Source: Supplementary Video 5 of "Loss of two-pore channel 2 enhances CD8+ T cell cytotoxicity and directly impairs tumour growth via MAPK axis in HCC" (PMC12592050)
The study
The authors knock out TPC2, or the lysosomal channel TRPML1 (ML1) for comparison, in human (Hep3B) and mouse (RIL175) hepatocellular carcinoma cells, and examine lysosomes, growth, signalling and interaction with T cells.

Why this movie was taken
It is one of a set following single pH sensor microparticles in wild-type and knockout cells. This one should be live RIL175 TPC2 knockout cells. The silica particles carry a pH-sensitive dye (FITC) and a reference dye (RBITC); their calibrated ratio reports local pH. One particle is marked by a coloured disc with its track drawn as a line, colour-coded by pH: cyan is neutral, magenta acidic. The cells appear in greyscale, probably transmitted light. Single panel, 71 frames. Confocal time-lapses ran over 15 h at 37 °C; the frame interval and the part shown are not stated. Scale bar 5 µm.

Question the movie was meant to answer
How does the particle move, and does the pH around it change over time?

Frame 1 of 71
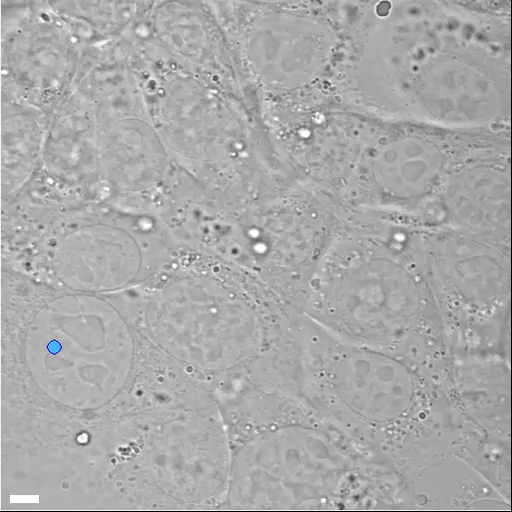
RIL175 liver cancer cells, here probably lacking TPC2, form a nearly continuous sheet, and the experiment asks what they do with a pH-reporting silica particle. Cells generally engulf such particles by phagocytosis or macropinocytosis. The V-ATPase then pumps protons into the new compartment as it matures and fuses with lysosomes, while dynein and kinesin carry it along microtubules, often ending near the nucleus. TPC2 normally releases sodium and calcium from endolysosomes and influences their fusion and trafficking, so its loss could alter the particle's route or its acidification. The particle's FITC signal falls as protons accumulate, while RBITC provides the reference.

The cells look intact and attached, with smooth oval nuclei, large nucleoli and granules clustered beside many nuclei. Those granules are probably lysosomes, other vesicles and lipid droplets, which unlabelled contrast cannot separate. The tracked particle reads about three-tenths of the way from the neutral to the acidic end of the scale and has no track yet. It overlies a large nucleus about 18 µm across, most likely above or below it rather than inside, since nuclei do not normally take up particles this size. Such a reading fits a particle still outside the cell or in a young, weakly acidified compartment; this single plane cannot tell which.

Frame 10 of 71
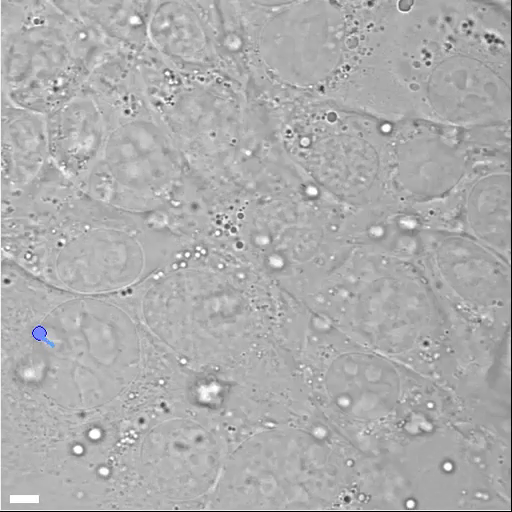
The particle has probably been taken up and entered an early acidifying compartment. Its reading moves steadily toward the acidic end from the first frames, from about 29% to 47% of the scale, and goes on changing while the particle hardly moves, so it does not depend on a shift in position. If it is inside the cell, V-ATPase is probably pumping protons into its vesicle, so early acidification would not require TPC2. Acidity beginning at the cell surface cannot be excluded.

The particle travelled about 3.5 µm from over the nucleus to its edge, most of it by frame 6, while that nucleus moved slightly the opposite way, so field drift does not explain the path. Passing the nuclear rim supports the earlier view that it lay above or below the nucleus. Microtubule motors could have carried it, but cortical flow or rolling on the cell surface remains possible. Single particles and small clusters appear at several places in frames 4 and 5, one group beside the marked particle, while nearby nuclei remain in focus. More silica particles are therefore probably landing from the medium, already clumped in places, so uptake across the sheet may be only starting. The focal plane then changes at frame 6.

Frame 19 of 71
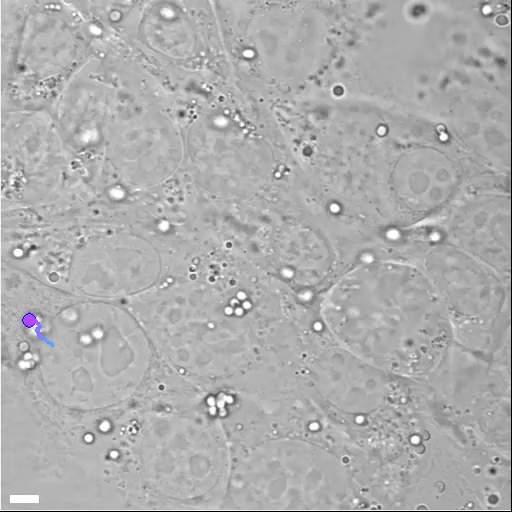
The particle's surroundings have become clearly more acidic, which supports uptake and now fits a maturing endolysosomal compartment. Its reading rose only gradually toward the acidic end at first, from about 47% to 57% of the scale by frame 18, then jumped to 72% in one frame while the particle moved only about 1 µm. The colour scale gives no exact pH here. Such a step could follow fusion with an already acidic lysosome that brings in more V-ATPase, though fusion itself is not visible. If these are knockout cells, TPC2 is not essential for this acidification.

The particle moved about 3 µm further, into the cytoplasm beside the nucleus, while the nucleus shifted slightly the other way. This slow, bending path fits intermittent motor transport as well as passive displacement by the moving cell.

Several blurred bodies have sharpened into clusters of particle-sized spheres; particles sinking onto the cells and a shifting focal plane could each do this.

Elsewhere a cell is rounding up. Its border becomes a smooth bright arc, its nuclear envelope is no longer visible, and thick short streaks fill its centre, probably condensed chromosomes as it enters mitosis.

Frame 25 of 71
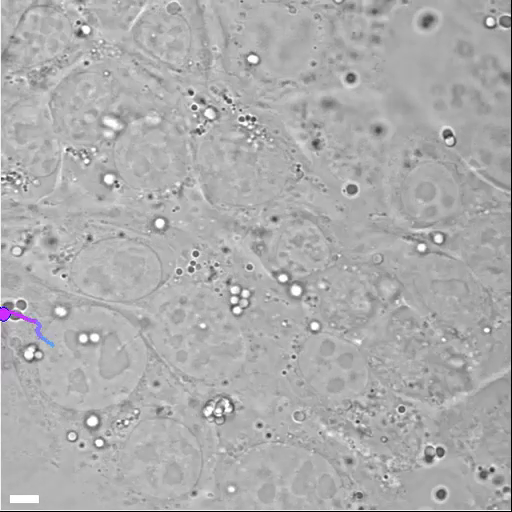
The particle's compartment has stayed strongly acidic and acidified further, from about 72% to 82% of the scale, so the earlier drop was not a momentary fluctuation. This supports delivery to a late endosome or lysosome where V-ATPase keeps pumping. Meanwhile the particle moved almost 5 µm away from a nearly stationary nucleus, straighter and faster at first, then slowing at the edge of the field. Kinesin-driven outward transport fits. However, round bodies beside it, perhaps other particles, ended up along its path, so flow or movement of the surrounding cytoplasm could have carried them together. Acidification here was therefore not tied to arrival next to the nucleus.

Elsewhere, the rounded cell divides. In frame 21 two sets of streaks lie toward opposite ends of a cleared centre, most likely chromosomes pulled apart in anaphase. One frame later a furrow, the work of an actomyosin ring, separates two rounded lobes, which flatten back into the sheet by frame 25. Final abscission cannot be seen. If these are knockout cells, losing TPC2 does not prevent division.

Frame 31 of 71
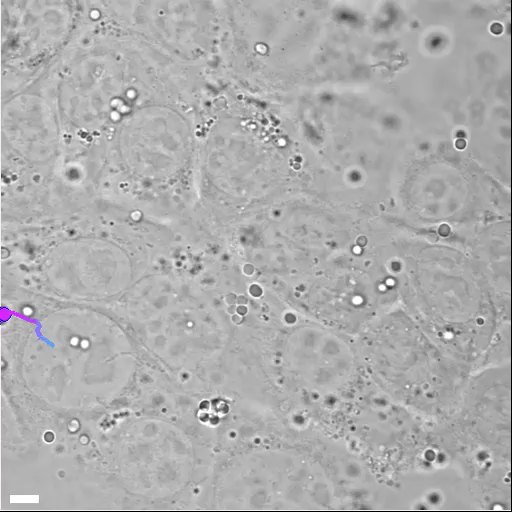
The marked particle's surroundings remain acidic and may still be acidifying slowly, because its reading creeps from about 82% to 85% of the scale. The particle sits at the very edge of the field, where its disc jitters by up to about 1 µm, so it is probably still followed but its position there is poorly tested. The round bodies next to it go out of view, and another particle behind it advances nearly 6 µm in the same direction.

The host cell's nucleus moved about 2.5 µm that way, and a neighbouring nucleus about 5 µm, while nuclei farther off barely moved or went other ways. Cell migration within the sheet, rather than stage drift, is probably carrying cytoplasm and particles along. This weakens my earlier case for kinesin: whole-cell movement may explain much of the final run.

Beside another nucleus, one particle steadily closed on a group of three, from roughly 7 to 3 µm. Dynein-driven gathering near the nucleus fits, though the shifting focus, which also flips particles from bright to dark, leaves their depth uncertain.

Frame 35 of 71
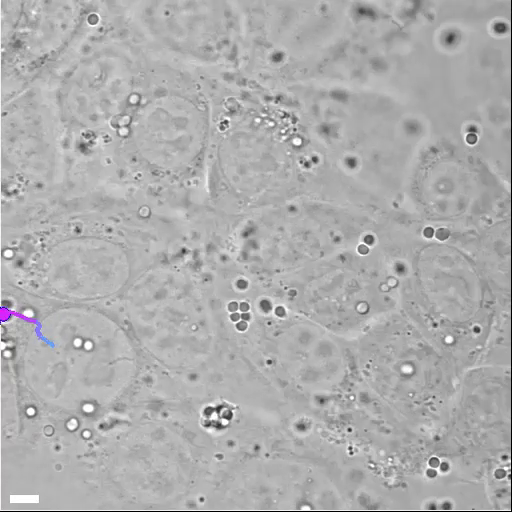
The marked particle adds little new pH information. Its reading stays near 85% of the scale and its disc shifts by less than about 0.5 µm at the field's edge, so acidity seems to be held, though a particle partly out of view is a weak test. The run that carried it out has also stopped: the particle behind it and the host nucleus now shift by less than about 1 µm, consistent with the cell pausing its migration.

Elsewhere the sheet keeps rearranging. One nucleus moves 2 to 3 µm, and the arc of bright granules beside it moves similarly. Microtubules and their organising centre probably hold such vesicles near the nucleus, so much of their motion is the cell's own.

Individual particles still change partners. Two near a compact group of five approach from about 8 to 3 µm, mostly late, which could reflect motor transport or cytoplasmic flow. Conversely, the particle that had joined three others separates again to about 5 µm, so my suggestion of steady dynein gathering there is weakened. The five stay tightly packed, perhaps in a shared vacuole or stuck together.

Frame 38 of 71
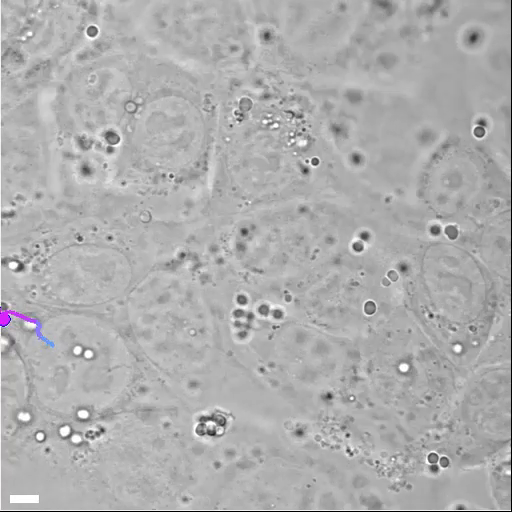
The marked particle's reading stays acidic, at about 86% of the scale, as its disc shifts by about 0.6 to 0.8 µm, roughly alongside its neighbour and the paired particles over the host nucleus (about 1 to 1.5 µm). Moving with them suggests that it is still being followed at the field's edge, so sustained acidity is likely, although poorly tested there. Particles across the sheet shift in different directions, which favours cell movement over stage drift.

In the centre, particle gathering continues. A lone particle and the incoming pair close on the compact five, each narrowing the gap by roughly 1 µm as the five also move toward the pair. Dynein-driven convergence or cytoplasmic flow would fit.

In another cell, a round body and its adjoining granules travel steadily together for 2 to 3 µm toward the perinuclear granules. The nearby cell border moves about 1 µm the same way, so cell deformation explains part of this; joint microtubule transport or tethering could supply the rest. Fusion is not visible.

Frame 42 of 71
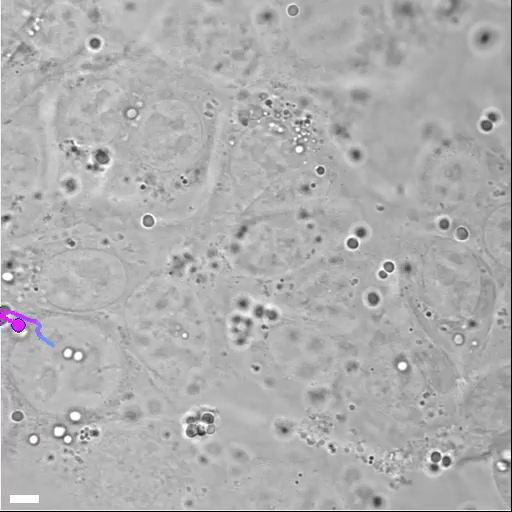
The marked particle has reversed and moved back to the host nucleus while still reading strongly acidic, so its compartment probably stayed acidic throughout its time at the edge of the field. In presumed TPC2 knockout cells, acidity therefore seems to be held, probably by continued V-ATPase pumping, without that channel. It returns by nearly 3 µm, fastest in the last step, provided the tracker kept the same particle.

The host nucleus and the paired particles over it moved about 2 µm the opposite way, so whole-cell migration cannot explain this approach. Dynein transport fits, though local cytoplasmic flow remains possible. The particle behind it also came closer, and the two now nearly touch at the nuclear rim; a shared vacuole cannot be resolved.

In a neighbouring cell, two blurred particles and a granule cluster shifted together by 3 to 4 µm past a nearly stationary nucleus, suggesting bulk cytoplasmic movement rather than separate motor runs.

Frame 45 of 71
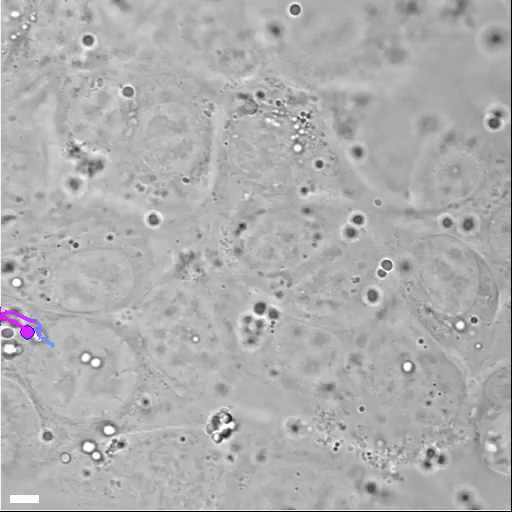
The host cell is now moving as a whole and carrying its acidic particle along, so motor transport is no longer needed to explain the particle's path. The marked particle moved about 2 µm inward from the field's edge, slowing slightly. The host nucleus, with its overlying pair, moved about 3 µm in nearly the same direction. The particle therefore stayed at the nuclear rim without gaining on the nucleus, which does not extend my earlier case for dynein.

Below the nucleus, four particles and a granule cluster moved together by 5 to 6.5 µm, accelerating, while distant particles barely moved or went the other way. This local gradient fits actomyosin-driven flow or a migrating neighbour rather than stage drift. A curved border, probably another cell's, and two round bodies also came into view behind the host.

The compartment still reads strongly acidic, so proton pumping and leak are probably near balance, even though TPC2 is presumably absent.

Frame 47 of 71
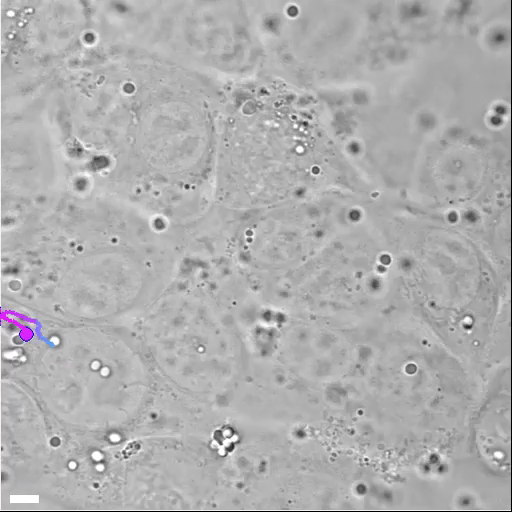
The marked particle stays strongly acidic while its host cell moves past it, so its compartment seems to hold its pH even when it is not carried with the nucleus. The host nucleus and overlying pair advance another 2 µm, but the particle hardly moves, which weakens the simple carrying-along in my last note. Tethering to cortex or microtubules could hold it back. The particle that had nearly touched it at the nuclear rim instead goes on with the nucleus and draws from about 2 to 5 µm ahead, so the two are probably not in one vacuole. Another particle closes from behind to about 1.5 µm, so the tracker could confuse neighbours in this crowd.

The host, the adjacent nucleus and many particles below shift 2 to 3 µm in a similar direction, while distant particles barely move or go the opposite way, which fits collective cell movement. The central five and their pair are swept along without drawing closer, so convergence has paused.

In the cell just below the host, thick curved streaks fill a rounded central area with no visible nuclear envelope, probably chromosomes condensing for mitosis.

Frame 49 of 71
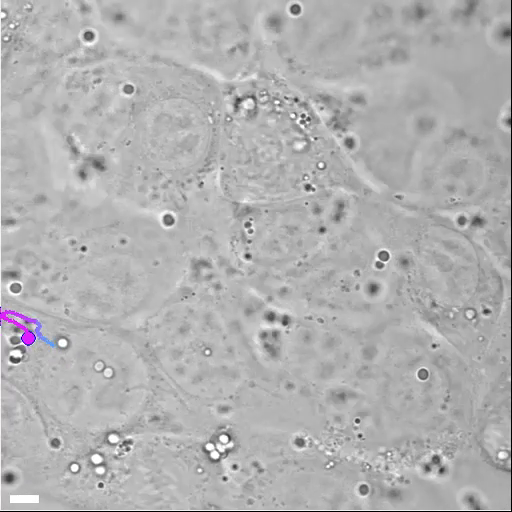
The host cell has nearly stopped migrating, while its marked particle stays strongly acidic. In cells presumed to lack TPC2, this compartment therefore shows no detectable loss of acidity as the cell slows. The paired particles over the host nucleus shift only about 0.7 µm. The marked particle makes a similar small step, then rests, so weak carrying by the cell is enough to explain it. The large particle group and most of the particles below the nucleus also move by less than about 1 µm, suggesting that the collective flow has paused.

Some particles still move independently. The one at the start of the track advances about 1.5 µm further over the nuclear rim. In an upper cell, one blurred particle closes on another from about 5 to 2.5 µm in a single step, then stays close. Elsewhere, a particle separates from a pair, from about 3.5 to 5 µm. Such opposing moves fit intermittent motor transport or local flow, but shifting focus leaves their depth uncertain.

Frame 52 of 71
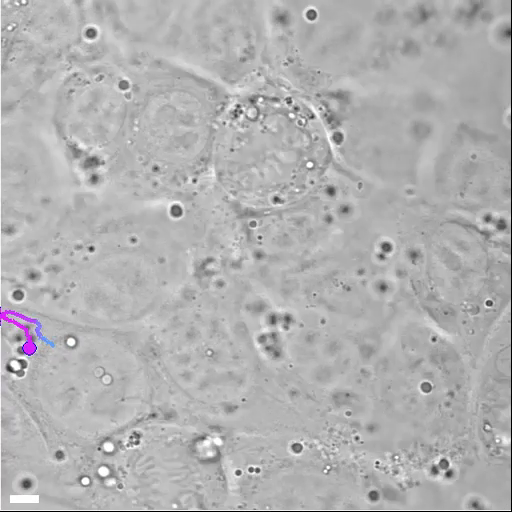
A cell in the upper sheet is rounding up, probably entering mitosis. Its angular outline contracts over successive frames into an almost circular one, and its far corner withdraws, leaving a thin tail along the neighbouring cell, probably a retraction fibre. No nuclear envelope is visible, and short streaks in its centre could be condensed chromosomes. In other cells, mitotic rounding comes from adhesion loss, cortical actomyosin tension and osmotic pressure. Early detachment or death is possible, but there is no blebbing. Particles and vesicles stay mostly around its periphery; a dark particle near its lower border shifts about 6 µm along the rim as the edge retracts, so reshaping may explain much of that movement.

The cell below the host is further on: by frames 51 and 52 its streaks form two comb-like rows facing each other, most likely chromosome arms at the start of their separation.

The marked particle remains strongly acidic while moving about 1.7 µm alongside the adjacent clump, compared with roughly 1 µm for the pair over the nucleus. Shared cytoplasmic flow is therefore likely.

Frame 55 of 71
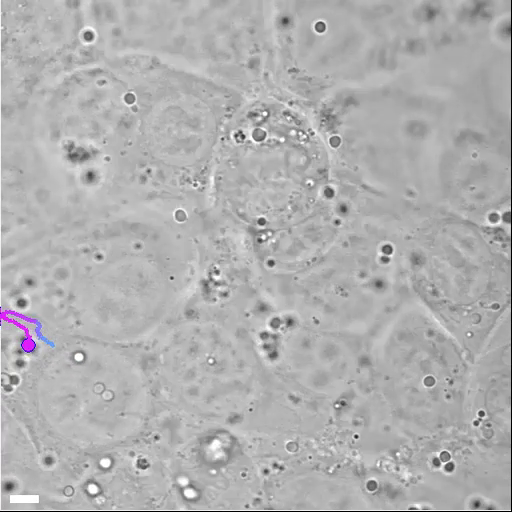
The cell below the host divides. In frame 53 its streaks lie on either side of a cleared centre, and one frame later a bright cleft separates two lobes, as expected for anaphase followed by a closing actomyosin ring. The field edge cuts this cell off, so the reading is probable rather than certain.

The host nucleus moves toward it and away from the marked particle, yet the particle's compartment stays strongly acidic, so in cells presumed to lack TPC2 the acidity does not depend on staying beside the nucleus. The paired particles over the nucleus, the particle at its upper rim and the clump next to the marked one all move about 3 µm the same way, more than half of it in the step when the cleft appears. The dividing neighbour may therefore be pulling on the host. The marked particle shifts only about 0.5 µm, slightly the opposite way. That weakens my last suggestion of shared cytoplasmic flow. Tethering could explain it, but so could its lying in an overlapping or neighbouring cell.

The rounded upper cell shows no cleavage furrow. Its outline lengthens slightly, while its internal granules and particles move 3 to 4 µm together; particles just outside barely move. The central streaks have faded without a visible nuclear envelope. Mitosis there remains plausible but unproven.

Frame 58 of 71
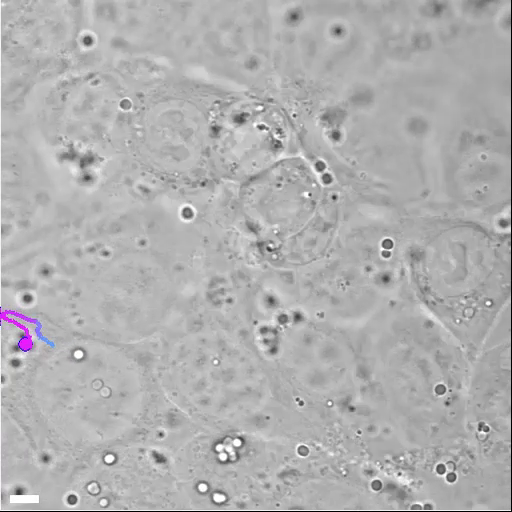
The upper cell has divided, so its rounding was mitosis, settling the doubt in my last note. It first shows two sets of finger-like streaks facing each other across a cleared centre, most likely chromosome arms trailing as spindle microtubules pull the sets apart in anaphase. One frame later a deep furrow separates two rounded lobes, the work of an actomyosin ring. The gaps beside the furrow then narrow as the daughters press together and start to flatten. Abscission cannot be seen. If TPC2 is absent, it is not needed for these steps.

The daughters inherit the cargo unequally: most visible granules and at least two blurred particles stay in one, where they had already clustered before the split. This is probably passive partitioning. A pair of particles at the cell's border is drawn about 5 µm toward the furrow, probably by the reshaping surface.

The marked particle shifts only about 0.5 µm and stays strongly acidic.

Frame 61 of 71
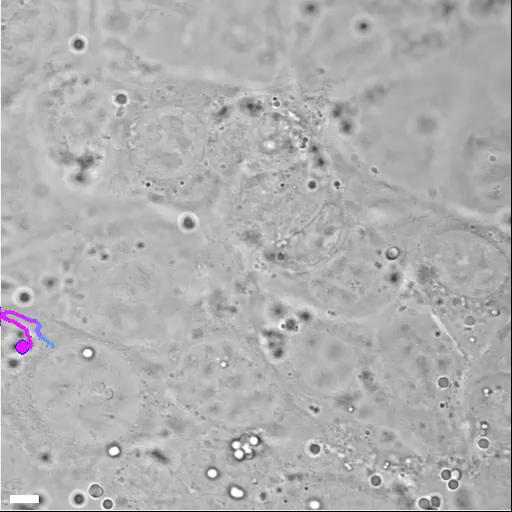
The two daughters are spreading back into the sheet, the usual exit from mitotic rounding as cortical tension falls and adhesions re-form. The sharp boundary between them fades mostly in the first frame, then the lower daughter's round outline softens and the cells look flatter and more granular. Part of that softening may be focus. No nuclear envelope is distinguishable in either, and abscission remains unresolved. The particle pair beside the furrow moves back about 3 µm toward the upper daughter, mostly in the first step, probably with the relaxing surface. Below the lower daughter lies a crescent-shaped body, probably a neighbour's nucleus indented by it.

In the lower sheet, slow flow resumes: the five-particle group and the particles near it travel about 1.5 µm in similar directions, and a larger clump below about 2 µm. The five stay within about a particle's width of one another, so they may be stuck together or share a vacuole.

The marked particle shifts only about 0.7 µm and remains strongly acidic. Its reading has crept up to about 91% of the scale, so slow acidification seems to have continued long after the early drop.

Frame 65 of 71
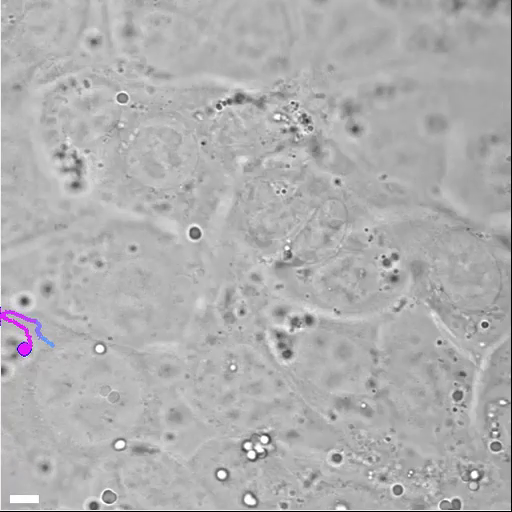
The lower part of the sheet is sliding again, while the marked particle stays behind and strongly acidic, so its compartment's pH again looks independent of surrounding cell movement. Particles there travel the same way, by about 1 µm over the host nucleus, 2 µm at the five-particle group and 4 µm farther from the host. Upper cells barely move or drift differently. This gradient fits migrating cells pulling on one another, not stage drift. The marked particle shifts only about 0.4 µm, and a neighbour leaves it, from roughly 3 to 5 µm, so the two are probably not in one vacuole.

In the distant cell, a particle jumps about 3 µm toward small granules in the first step, then moves with them and the nearby border. A brief motor run followed by carriage would fit, but fusion is not visible.

The daughters flatten further, without clear nuclear envelopes. Cell borders around a three-cell corner look sharper, partly through focus.

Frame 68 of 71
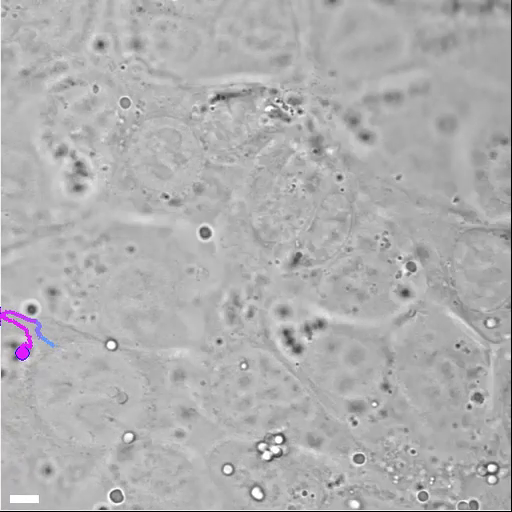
The lower sheet keeps sliding as a collective and leaves the marked particle behind, still strongly acidic; in presumed TPC2 knockout cells its compartment shows no visible loss of acidity. Particles over and around the host nucleus advance about 2 µm, the five-particle group slightly more, and particles and a nucleus farther along about 3 to 4 µm. The marked particle instead moves about 0.8 µm, slightly the other way, which again suggests tethering or residence in another cell. Upper cells now follow by about 1 µm, consistent with pulling through cell contacts, though stage drift could add a little.

In a cell near the three-cell corner, two large particles separate from about 3 to almost 5 µm, mostly in the first two steps. Separate motor runs or local flow could do this.

Smooth rounded outlines show intermittently in both daughters, clearest one frame before the last. They may be reassembled nuclear envelopes, but changing focus leaves this uncertain.

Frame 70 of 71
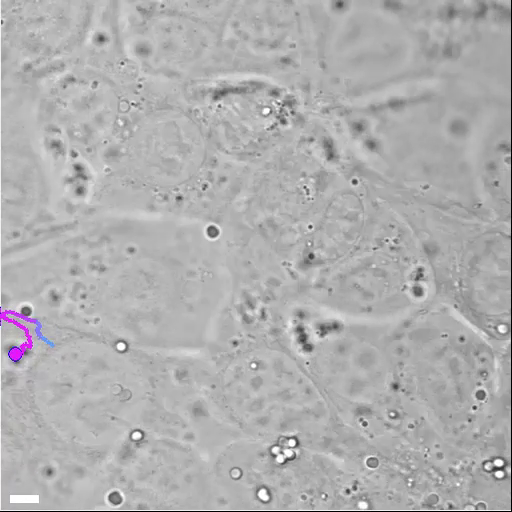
The marked particle stays strongly acidic while moving against the sheet, and its movement now looks less like that of a lone, tethered vesicle. It goes about 1.2 µm away from the host nucleus, and the particle beyond the track shifts about 1 µm the same way. Meanwhile particles over and around the host nucleus advance almost 2 µm in the opposite direction, and the five-particle group slightly more. Shared carriage in an overlapping or neighbouring cell now seems likelier than tethering, though no border separates them clearly.

Near the three-cell corner, a cell border bows outward and sharpens beside the lower of the two particles that had separated. The upper one can no longer be told apart from a row of small dark granules, so their present spacing is unknown; it has probably gone out of focus.

The presumed neighbour's nucleus beside the lower daughter shows a fuller oval outline than the earlier crescent, as expected if a flattening daughter presses on it less; focus could contribute.

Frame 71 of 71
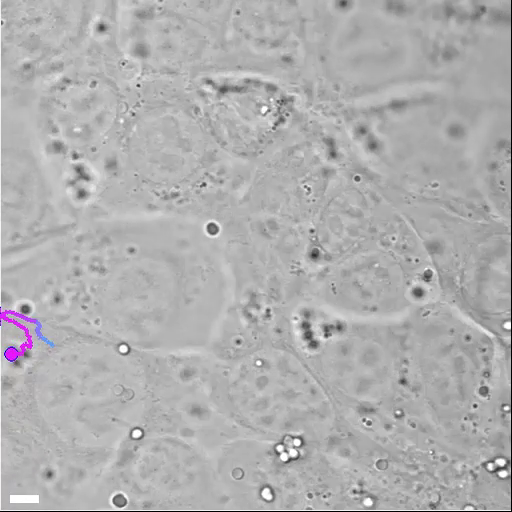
The marked particle's compartment ends the movie strongly acidic, at about 91% of the scale. In these presumed TPC2 knockout cells, uptake and most of the acidification probably happened early, with a slow further rise, and V-ATPase pumping now appears to balance proton leak without this channel. The particle moves another 0.8 µm or so away from the host nucleus, and the particle beyond its track shifts less, roughly the same way. The pair over the nucleus goes about 0.5 µm in the opposite direction, and the five-particle group nearly 1 µm. That opposition again favours carriage in an overlapping or neighbouring cell, so over the whole movie the acidity does not follow position or speed. One particle, with its moment of uptake unknown, cannot show whether TPC2 loss alters the rate or extent of acidification.

Near the three-cell corner, a distinct round body now lies against the border, about 3.5 µm from its partner, where dark granules sat before. The upper particle has probably come back into focus closer to its partner than before. Nuclear outlines sharpen in some cells and fade in others as focus shifts, so they say little about the daughters' nuclear envelopes.

